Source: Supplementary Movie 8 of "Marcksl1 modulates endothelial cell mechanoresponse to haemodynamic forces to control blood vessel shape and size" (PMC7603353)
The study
The authors use live zebrafish embryos and cultured human endothelial cells to ask how the actin cytoskeleton and the actin-binding protein Marcksl1 relate to endothelial cell shape and blood vessel size under blood flow.

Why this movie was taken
To test the role of the endothelial cell cortex in a vessel carrying blood, the authors targeted a small site on the wall of an arterial intersegmental vessel with a 405 nm laser. The embryo is 3 days old, Tg(kdr-l:ras-mCherry), with no Marcksl1 manipulation stated; the reporter labels endothelial membranes. Single panel, single optical plane, shown in inverted greyscale (darker means more signal). The asterisk marks the ablation site; wall not hit by the laser serves as the internal control. The clock reads minutes:seconds:milliseconds as described by the authors, with two digits in the last field, running from 00:00:00 to 00:18:10 (about 18 s over 110 frames). Scale bar 5 µm. The exact frame of the laser pulse is not stated.

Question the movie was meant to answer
What, if anything, happens to the endothelial membrane at the targeted site and elsewhere along the vessel wall after local laser ablation?

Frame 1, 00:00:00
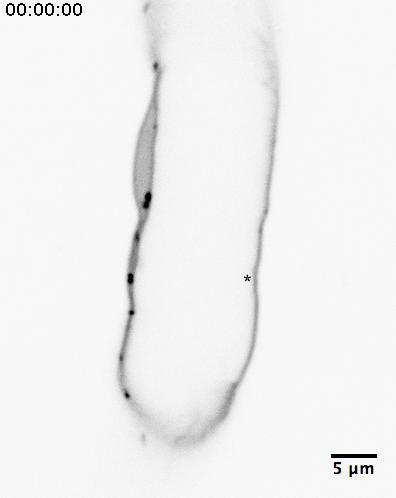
The arterial intersegmental vessel is a tube of very thin endothelial cells that carries blood from the dorsal aorta up between the somites. Blood pressure pushes the wall outward and flow drags along its inner face. Each cell resists with its cortex, a thin actin and myosin mesh tied to the plasma membrane, helped by junctions and the surrounding matrix. In other cells, a local break in the cortex lets pressure push the membrane out as a bleb, until actin reassembles beneath it and pulls it back. The laser asks whether this endothelium depends on its cortex in the same way, and whether any response stays local. Ras-mCherry reports membrane, so the cortex itself must be inferred.

At present the lumen is open, about 13 µm across, and the endothelium beside the asterisk is a continuous, smooth, submicron-thin line with no gap or bulge. The opposite wall swells to about 2 µm where it is evenly filled with reporter, probably the thicker region around a nucleus. The dense puncta along that side are probably reporter-rich vesicles or membrane clusters, and they predate any visible response. The closed lower end is probably the vessel curving out of the optical plane. The wall looks undamaged, though one frame cannot say whether the pulse has been delivered.

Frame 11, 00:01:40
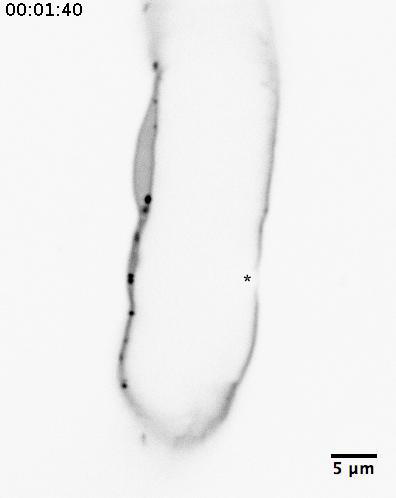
The laser has now hit the endothelium, which was still continuous at 01:30. By 01:40 the ras-mCherry line has almost vanished over about 3 µm beside the asterisk. The loss fades gradually outward, still about half some 2 to 2.5 µm from the centre and a tenth at about 6 µm, while the opposite wall keeps its signal and the outline on both sides holds.

Intense 405 nm light can bleach mCherry as well as damage membrane and cortex, so lost reporter alone does not prove a hole. A graded shoulder several micrometres long is what a mobile membrane reporter would leave if it diffused through the spot while being bleached; a torn wall should end sharply. The edges have not recoiled or curled and the lumen keeps its width, so bleaching with the wall still in place is probably much of it. Plasma is unlabelled, so a small leak would go unseen. The cortex may already be weakened, but no clear bleb shows it yet.

On the opposite wall, the lowest punctum has moved about 1 µm up the wall, starting before the pulse, which suggests routine vesicle traffic. The clock's last field rolls over at sixty, so the true time scale, and any speed, is uncertain.

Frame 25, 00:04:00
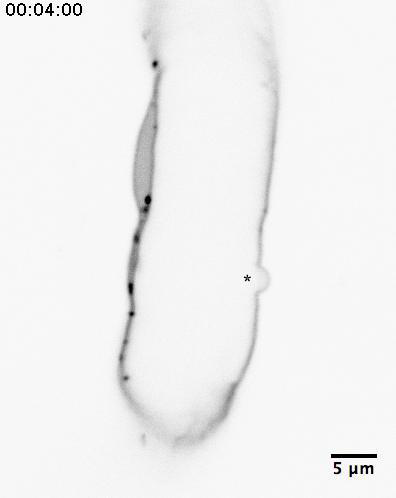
The endothelium is now giving way at the targeted site. A shallow outward bow of about 0.4 µm is present by 01:50, and by 04:00 it has grown steadily into a smooth dome about 1.3 µm high, pointing away from the lumen. Its base stays near 3 µm, matching the zone that lost most of its signal. The partly dimmed wall on either side keeps its line, so losing reporter alone does not make the wall bulge and the mechanical failure is local.

The likely cause is that the laser weakened the cortex and its membrane attachment, letting pressure push out membrane that intact cortex holds in place elsewhere. The dome's faint but continuous outline supports bleaching over a lasting hole; ras-mCherry is probably diffusing in from neighbouring membrane. No line crosses the base, so the whole thin wall may be ballooning, although an abluminal bleb with a bleached inner membrane would look similar. Lost matrix support could also contribute.

On the opposite wall, a punctum pair slides about 1 µm down while the lowest one moves up, which fits traffic better than wall drift.

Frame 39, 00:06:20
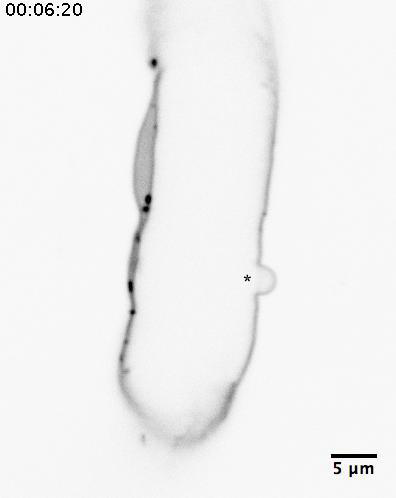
The endothelium keeps ballooning out at the targeted site, with no sign that a repaired cortex is pulling it back. The dome rises steadily from about 1.3 to 2 µm, while its base widens only slightly, to just over 3 µm. It is now slightly more than a hemisphere, as expected if pressure inflates a weak patch held at its rim by intact cortex or matrix. The slight widening may mean that membrane is peeling from its support at the edge.

If the dome is roughly a spherical cap, its surface has grown by more than half. Bilayers tear after stretching only a few percent, so membrane is probably flowing in from neighbouring wall or unfolding from small reserves. The outline darkens as it grows, which fits fresh ras-mCherry arriving and argues against simple thinning. It stays unbroken, further weakening the case for a lasting hole. No inner line has reappeared across the base, favouring whole-wall ballooning, though not settling it.

Untargeted wall stays smooth, so the response remains local.

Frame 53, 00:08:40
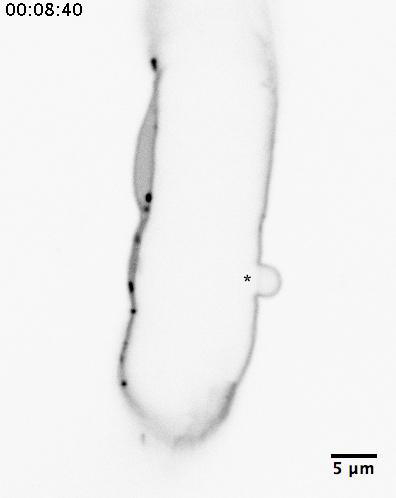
The weakened endothelium keeps inflating, a little more slowly in height than before, so resistance is building but not yet strong enough to stop it. The dome rises from about 2 to 2.6 µm while its base widens only to about 3.5 µm. If it is a spherical cap, its surface has grown by roughly half again, yet its outline stays unbroken, so membrane supply is still keeping up.

Past a hemisphere, further growth enlarges the radius, and holding the same pressure then takes more wall tension, so shape alone will not stop the bulge. It does not accelerate, however. Membrane inflow, drag, surrounding tissue or early cortex regrowth may be setting the pace. There is no flattening or retraction to show effective repair. The narrow base suggests that the neighbouring cortex and its attachments still hold.

On the opposite wall, a small inward projection resolves into a bright punctum about 1.3 µm farther down, and one of the pair near the swelling dims. Both fit vesicle traffic, partly through the optical plane.

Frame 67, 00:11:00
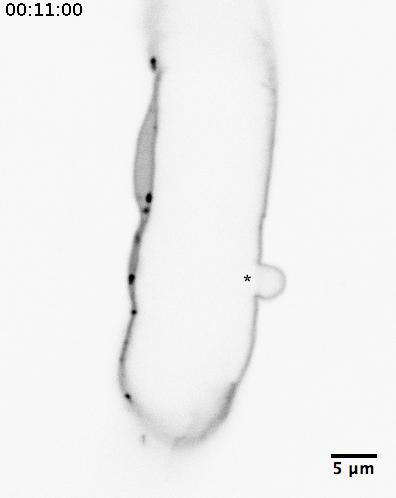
The endothelium is still inflating at the targeted site, but the pace is easing: the bulge rises from about 2.6 to 3.1 µm, mostly in the first half of the interval. The base stays near 3.5 µm while the body reaches nearly 4 µm and begins to overhang its rim, mainly on the lower side. That suggests a well-anchored rim, probably neighbouring cortex and matrix attachments.

As a rough spherical cap, the bulge has gained about 30% in surface, but similar absolute area to the previous interval. Steady membrane supply could therefore explain much of the slowing, since each addition spreads over a larger bulge. Rising tension, tissue resistance or early cortex regrowth could also contribute; the absence of retraction means repair is not yet demonstrated. The outline stays continuous, and untargeted wall does not bulge.

On the opposite wall, the lowest punctum travels about 1.4 µm down while another moves 0.9 µm up past stationary neighbours, supporting independent vesicle traffic.

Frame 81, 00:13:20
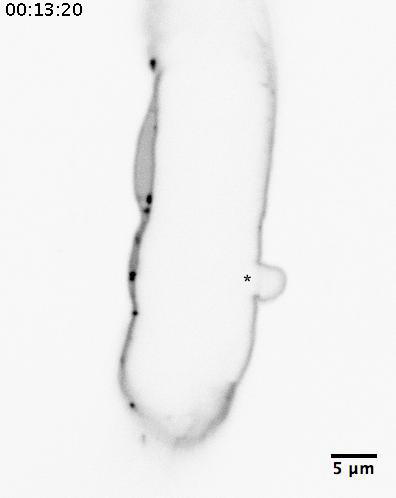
The endothelium has nearly stopped ballooning, so the forces on the weakened patch are now close to balance. The bulge stays near 3.1 µm high on a 3.5 µm base. The only growth is a gain of about 0.2 µm where its lower side sags past the rim, so the remaining give is lopsided, probably from uneven anchorage or surrounding tissue.

This weakens my earlier suggestion that steady membrane supply could explain much of the slowing, because continued supply at that rate should have enlarged the bulge visibly. Supply may be running out, wall tension or tissue may now match the pressure, or actin may be rebuilding a cortex. In other cells, blebs often stall as actin reassembles, but they then retract, and nothing retracts here. The outline remains unbroken, and untargeted wall stays smooth.

On the opposite wall, the lowest punctum travels another 1.1 µm down, continuing the vesicle-like traffic.

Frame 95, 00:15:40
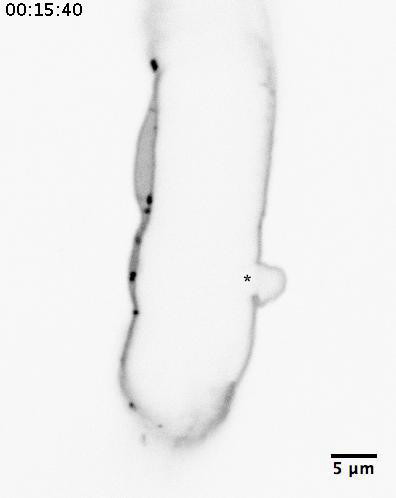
The weakened endothelium is still giving way, but now almost only along its lower side. The bulge stays about 3.1 µm high on a 3.5 µm base, while its lower flank sags a further half micron past the rim, turning a rounded outline into an angular one. My last note put the forces close to balance; that holds at the tip, but not here.

Even pressure on a uniformly tense membrane would favour a rounder shape, so support is probably uneven: neighbouring tissue or a partly rebuilt cortex may restrain the tip, while the lower flank spreads into looser space beside the vessel. The lower lip has thickened and now carries about 1.8 times the signal of the wall just below, up from about 1.3 times. Nearly double signal is what two layers lying together would give, so the flank is probably folded back against intact wall, though local membrane gathering could look similar. The outline remains unbroken and nothing retracts.

Untargeted wall stays smooth. On the opposite side, the previously travelling lowest punctum nearly halts, and a faint one appears near the closed end, consistent with vesicles pausing and crossing the optical plane.

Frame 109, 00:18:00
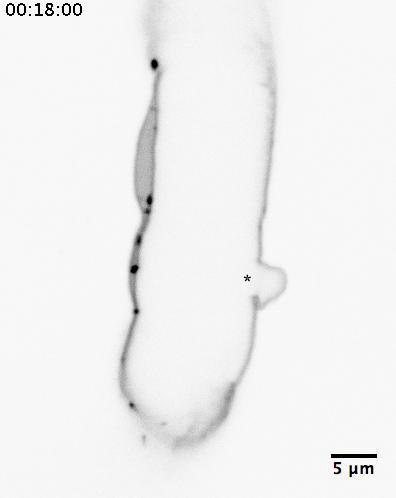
The weakened endothelium has almost settled into a lasting local bulge: the tip stays about 3.1 µm out on a roughly 3.5 µm base, and the lower flank creeps only about 0.3 µm farther past the rim. The flanks now look slightly pinched beside the rounded tip. Pressure on an evenly tense membrane should not leave inward-curving flanks, so surrounding tissue or patchy, partly rebuilt cortex is probably restraining them. The dense lower lip persists, consistent with the flank lying folded against intact wall.

The outline remains continuous and nothing retracts, so repair is not shown by the end of this sequence. Untargeted wall never bulged, which supports a local role for the cortex in holding endothelial shape against pressure. Without an actin marker, laser damage to membrane, junctions or matrix cannot be excluded.

On the opposite wall, a closely paired punctum moves about 0.7 µm up and turns while its neighbours barely shift, again fitting vesicle traffic.

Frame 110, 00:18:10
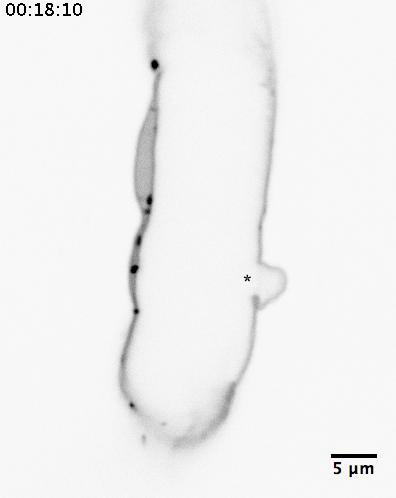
The endothelium holds its shape over this last single-frame step: the bulge keeps its 3.1 µm height, narrow base, pinched flanks and dense lower lip, and the puncta on the opposite wall do not measurably move. Such a short step cannot separate a true stop from the slow creep seen before it.

Across the sequence, the targeted wall lost reporter signal, ballooned outward, slowed and stayed out, while untargeted wall never bulged. That fits pressure deforming a patch whose cortex was locally weakened, although cortex was not imaged and matrix or junction damage remains possible.

What the missing retraction means depends on the clock. Blebs in other cells typically expand for 10 to 30 seconds and retract over a minute or two [PMC4632591]. If this took about 18 s, cortex repair may simply not have had time; if the clock really counts 18 minutes, as its rollover at sixty allows, repair has failed or is unusually slow. The reporter's own motion favours seconds: the early spread of its loss along the wall implies a diffusion coefficient near 1 µm² per second on that clock, close to the mobile fraction of H-Ras in zebrafish skin [PMC8891639], but only about 0.02 on a minute clock. That is a rough estimate, because membrane was also moving into the bulge.

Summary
The endothelium of this vessel is a very thin tube wall that must hold its shape against blood pressure. A cortex of actin and myosin beneath the membrane is thought to help. At 00:00:00 the wall was smooth. Between 01:30 and 01:40 the targeted patch lost most of its ras-mCherry signal over about 3 µm, with weaker loss several micrometres farther along the same wall, probably largely by bleaching. A shallow outward bow appeared by 01:50 and became a dome 1.3 µm high by 04:00, then about 3.1 µm by 11:00, on a base of about 3.5 µm. Its continuous outline partly regained signal, probably as reporter and membrane moved in from beside it. Outward growth slowed gradually and had nearly stopped by 11:00, but the lower flank kept sagging past the rim to about 18:00, probably folding against intact wall, which suggests uneven support. Nothing had retracted by 18:10. The simplest reading is pressure inflating a patch whose cortex was weakened. Whether this took 18 seconds or 18 minutes is not settled, because the clock's last field rolls over at sixty, but the speed of reporter mixing favours seconds. An expansion of about 10 s would also match blebs in other cells, which grow for 10 to 30 s and retract over 1 to 2 min [PMC4632591].

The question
The movie clearly answers what the membrane does, but only partly why. After ablation the targeted wall balloons away from the lumen and stays out, while visible untargeted wall never bulges, although the walls draw slowly inward by a few tenths of a micron. The frames at 00:00:00, 04:00, 11:00 and 18:10 show this. Partly dimmed wall beside the bulge holds its line, so reporter loss alone does not explain the shape change. The local response supports a role for the cortex in resisting pressure, and the narrow base suggests the neighbouring wall still holds. Cortex and pressure were not imaged, however, so damage to membrane, junctions or matrix could contribute. This is one site in one optical plane, with no sham pulse or no-flow control. A small leak remains possible. No inner line reappears across the base, which favours the whole wall ballooning, and the same study's Movie 5 shows plasma-filled blebs under Marcksl1 overexpression. But the bulge outline stays well fainter than neighbouring wall, so a single membrane is not excluded.

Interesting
1. Reporter loss spreads far beyond the bulge. In the first frame after the pulse it is about half some 2 to 2.5 µm from the site and a tenth at 6 µm. By 18:10 wall more than 10 µm away has also faded by about a fifth, while the bulge has filled in and the opposite wall has lost only a few percent. Mobile reporter is probably mixing along the targeted cell or cells, with some membrane perhaps drawn into the bulge; focus drift could add to the later fading. Moderate confidence. Photoconvert a membrane marker beside the site and follow it, with a low-power bleach-only control.

2. The lumen narrows by roughly half a micron both above and below the targeted level, mostly after 04:00, and the opposite wall moves more than the targeted side. A fall in vessel pressure could help explain why the bulge stalls, but focus drift or wall contraction could look similar. Low confidence. Image volumes with labelled plasma and an actin reporter, and repeat with the heart stopped.

3. Puncta move both ways, up to 1.4 µm between 08:40 and 11:00, past stationary neighbours. That is about 0.6 µm per second if the clock counts seconds, a speed typical of microtubule motors, but 0.6 µm per minute if it counts minutes. Vesicle traffic is likely, the motor uncertain. Test with endosome markers, nocodazole and the original timestamps.

